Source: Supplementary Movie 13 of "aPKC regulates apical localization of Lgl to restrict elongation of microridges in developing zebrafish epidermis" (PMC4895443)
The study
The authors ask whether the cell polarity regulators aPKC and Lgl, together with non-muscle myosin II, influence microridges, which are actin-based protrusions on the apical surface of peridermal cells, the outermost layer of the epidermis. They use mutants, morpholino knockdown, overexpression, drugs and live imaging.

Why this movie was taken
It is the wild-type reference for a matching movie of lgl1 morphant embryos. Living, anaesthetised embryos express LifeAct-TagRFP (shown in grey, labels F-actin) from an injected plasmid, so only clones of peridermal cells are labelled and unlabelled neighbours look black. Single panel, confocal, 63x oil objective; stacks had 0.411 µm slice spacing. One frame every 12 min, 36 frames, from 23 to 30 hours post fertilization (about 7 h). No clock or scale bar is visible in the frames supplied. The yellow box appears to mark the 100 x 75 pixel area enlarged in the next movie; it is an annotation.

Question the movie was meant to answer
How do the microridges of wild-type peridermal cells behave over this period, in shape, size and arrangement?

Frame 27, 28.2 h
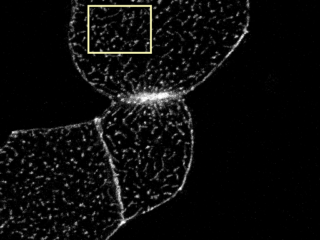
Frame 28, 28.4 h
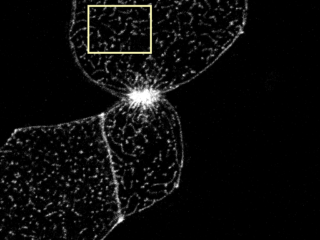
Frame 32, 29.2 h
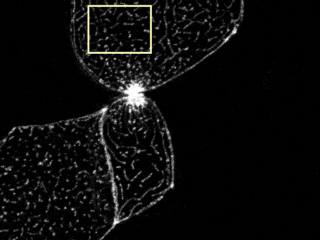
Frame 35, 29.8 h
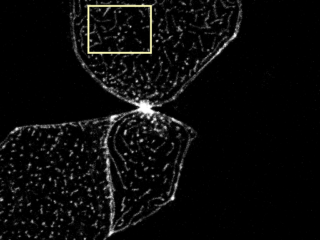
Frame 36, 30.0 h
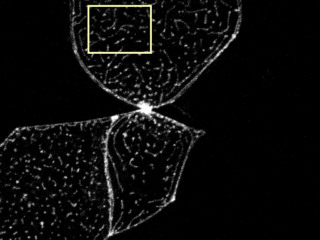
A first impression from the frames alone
Daughters stay joined only at a point, and the clefts beside them open instead of closing into a shared border. Seen: from 28.4 to 30.0 h the daughters meet only at the compact F-actin focus, while the unlabelled wedges on both sides persist and widen. No daughter-daughter junction is visible about 1.6 h after the focus forms. Established: many epithelia build a new daughter interface during or soon after cytokinesis, though neighbours can invade the furrow in some tissues. Inference: unlabelled neighbours probably fill the clefts and may meet under or beside the bridge, so division would act as a neighbour exchange in a sealed barrier layer.

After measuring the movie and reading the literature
Dividing skin cell stays pinched, clefts slowly narrow
In one dividing fish skin cell, the two halves are still joined only at a narrow waist 1.6 hours after pinching in, with no visible shared border beside it, and the dark gaps on either side become narrower rather than wider.

First, what cannot be tested. Whether unlabelled neighbours fill the clefts and exchange contacts needs their membranes, depth and a later end point. None is available, so the neighbour-exchange reading stays open, on one division in one cell.

A large labelled peridermal cell loses most microridges, furrows by frame 27 and holds a bright actin focus at its waist to the last frame. The reader is right that the halves meet only there in all nine frames from 28 to 36 and that no side border is seen. Cleft signal is near background; in a test on frame 36, a synthetic line at about 10% of normal border brightness was detectable. A border below the displayed plane, or inside the saturated focus, would be missed.

The reader is wrong about the direction of change. From frame 28 to 36 the opening angle falls from 72 to 47 degrees on the left and 91 to 53 on the right, and it falls in all 32 combinations of side, radius and threshold. The fall is uneven: the left is flat in frames 29-33, the right fluctuates. The right cleft only looks newly open because the lower daughter abruptly gains a corner. Nor is the contact a point: the waist narrows from 49 to about 24 pixels, roughly 5-6 micrometres on an inferred scale.

The plain explanation, inferred, is unfinished cytokinesis: a waist still several micrometres wide need not yet have built a border. Against it, width is 19, 25 and 24 pixels in the last three frames, so closure may have stalled.

None of the five other movies contains a comparable division. Wild-type Movie 3 begins with a one-sided waist and focus that relaxes without a border; a failed furrow is possible, but its start is not recorded.

The source paper uses this movie only for ridge fusion; Figures 4a and 1g show crops and the supplement searches found no division passage. The nearest opened paper already describes periderm division with microridge loss, return and neighbour shape change (PMC4309568). In the same surface layer at gastrulation, apical bridges last about 26 min, and daughters are said to share an interface or rearrange (PMC8034978). What is left is one slow waist in one cell. The captions also disagree by about 1.2 h: frame 1 here is Movie 1's last frame. Interest is low.

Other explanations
1. Neighbours keep the clefts and sisters lose contact. For: clefts stay dark up to the waist; a sharp new corner on the lower daughter in frames 35-36 may be a vertex of unlabelled cells (inference). Against: angles close; neighbours unlabelled; no end point. About 0.12.
2. A sister border already exists below the displayed plane or inside the saturated focus. For: projection is not stated in the Methods passages read; E-cadherin is stronger in a basolateral slice at 48 hpf. Against: faint streaks beyond cell edges are displayed, and a line at about 10% of a normal border would register. About 0.13.
3. Stalled furrow that will regress. For: no net narrowing in frames 34-36; Movie 3's waist relaxes without a border. Against: no regression here. About 0.09.
4. Tear, saturation, drift or splice. Against: paired focus, stable background, intact cells. About 0.01.

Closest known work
Nearest opened: PMC4309568 (Lam 2015; passages; its figure and movie not seen). Same periderm at about 30 hpf with mosaic F-actin label: microridges vanish before the furrow and return, and neighbours change shape. Cleft angle, sister border and waist duration are not described in the passages read. Left as new: only that in 1 cell the waist is still open and no border is seen at 96 min.
PMC8034978 (Rab25, zebrafish EVL; passages): sisters joined by apical cytokinetic bridges about 26 min in wild type and about 50 min in mutants; delayed bridges can be pulled open and furrows regress. It says daughters either share an interface or cells rearrange, citing Firmino 2016 and Gibson 2006, and cites Herszterg 2013 and Higashi 2016. Differs: gastrula stage, different start of the clock.
PMC10958491 (asynthetic fission; search result only): larval stage, different division.

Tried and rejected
Hidden border: 5x gain, log scale, cleft grey values and a synthetic-line sensitivity test; none found above about 10% of a normal border in the displayed plane. Widening: contradicted in 32 of 32 settings, one cell. Border within the waist: not readable, focus saturated. Threshold 20 and column-width profiles leaked, as did threshold 16 in frame 29. Repeats: Movies 1, 5, 7 and 15 show no comparable division in the frames viewed; Movie 3 has a relaxing one-sided waist, judged by eye. The actin mass in Movie 15 is not a furrow with two daughters. Firmino, Higashi and Herszterg papers were not returned by search and are known here only through the Rab25 paper.

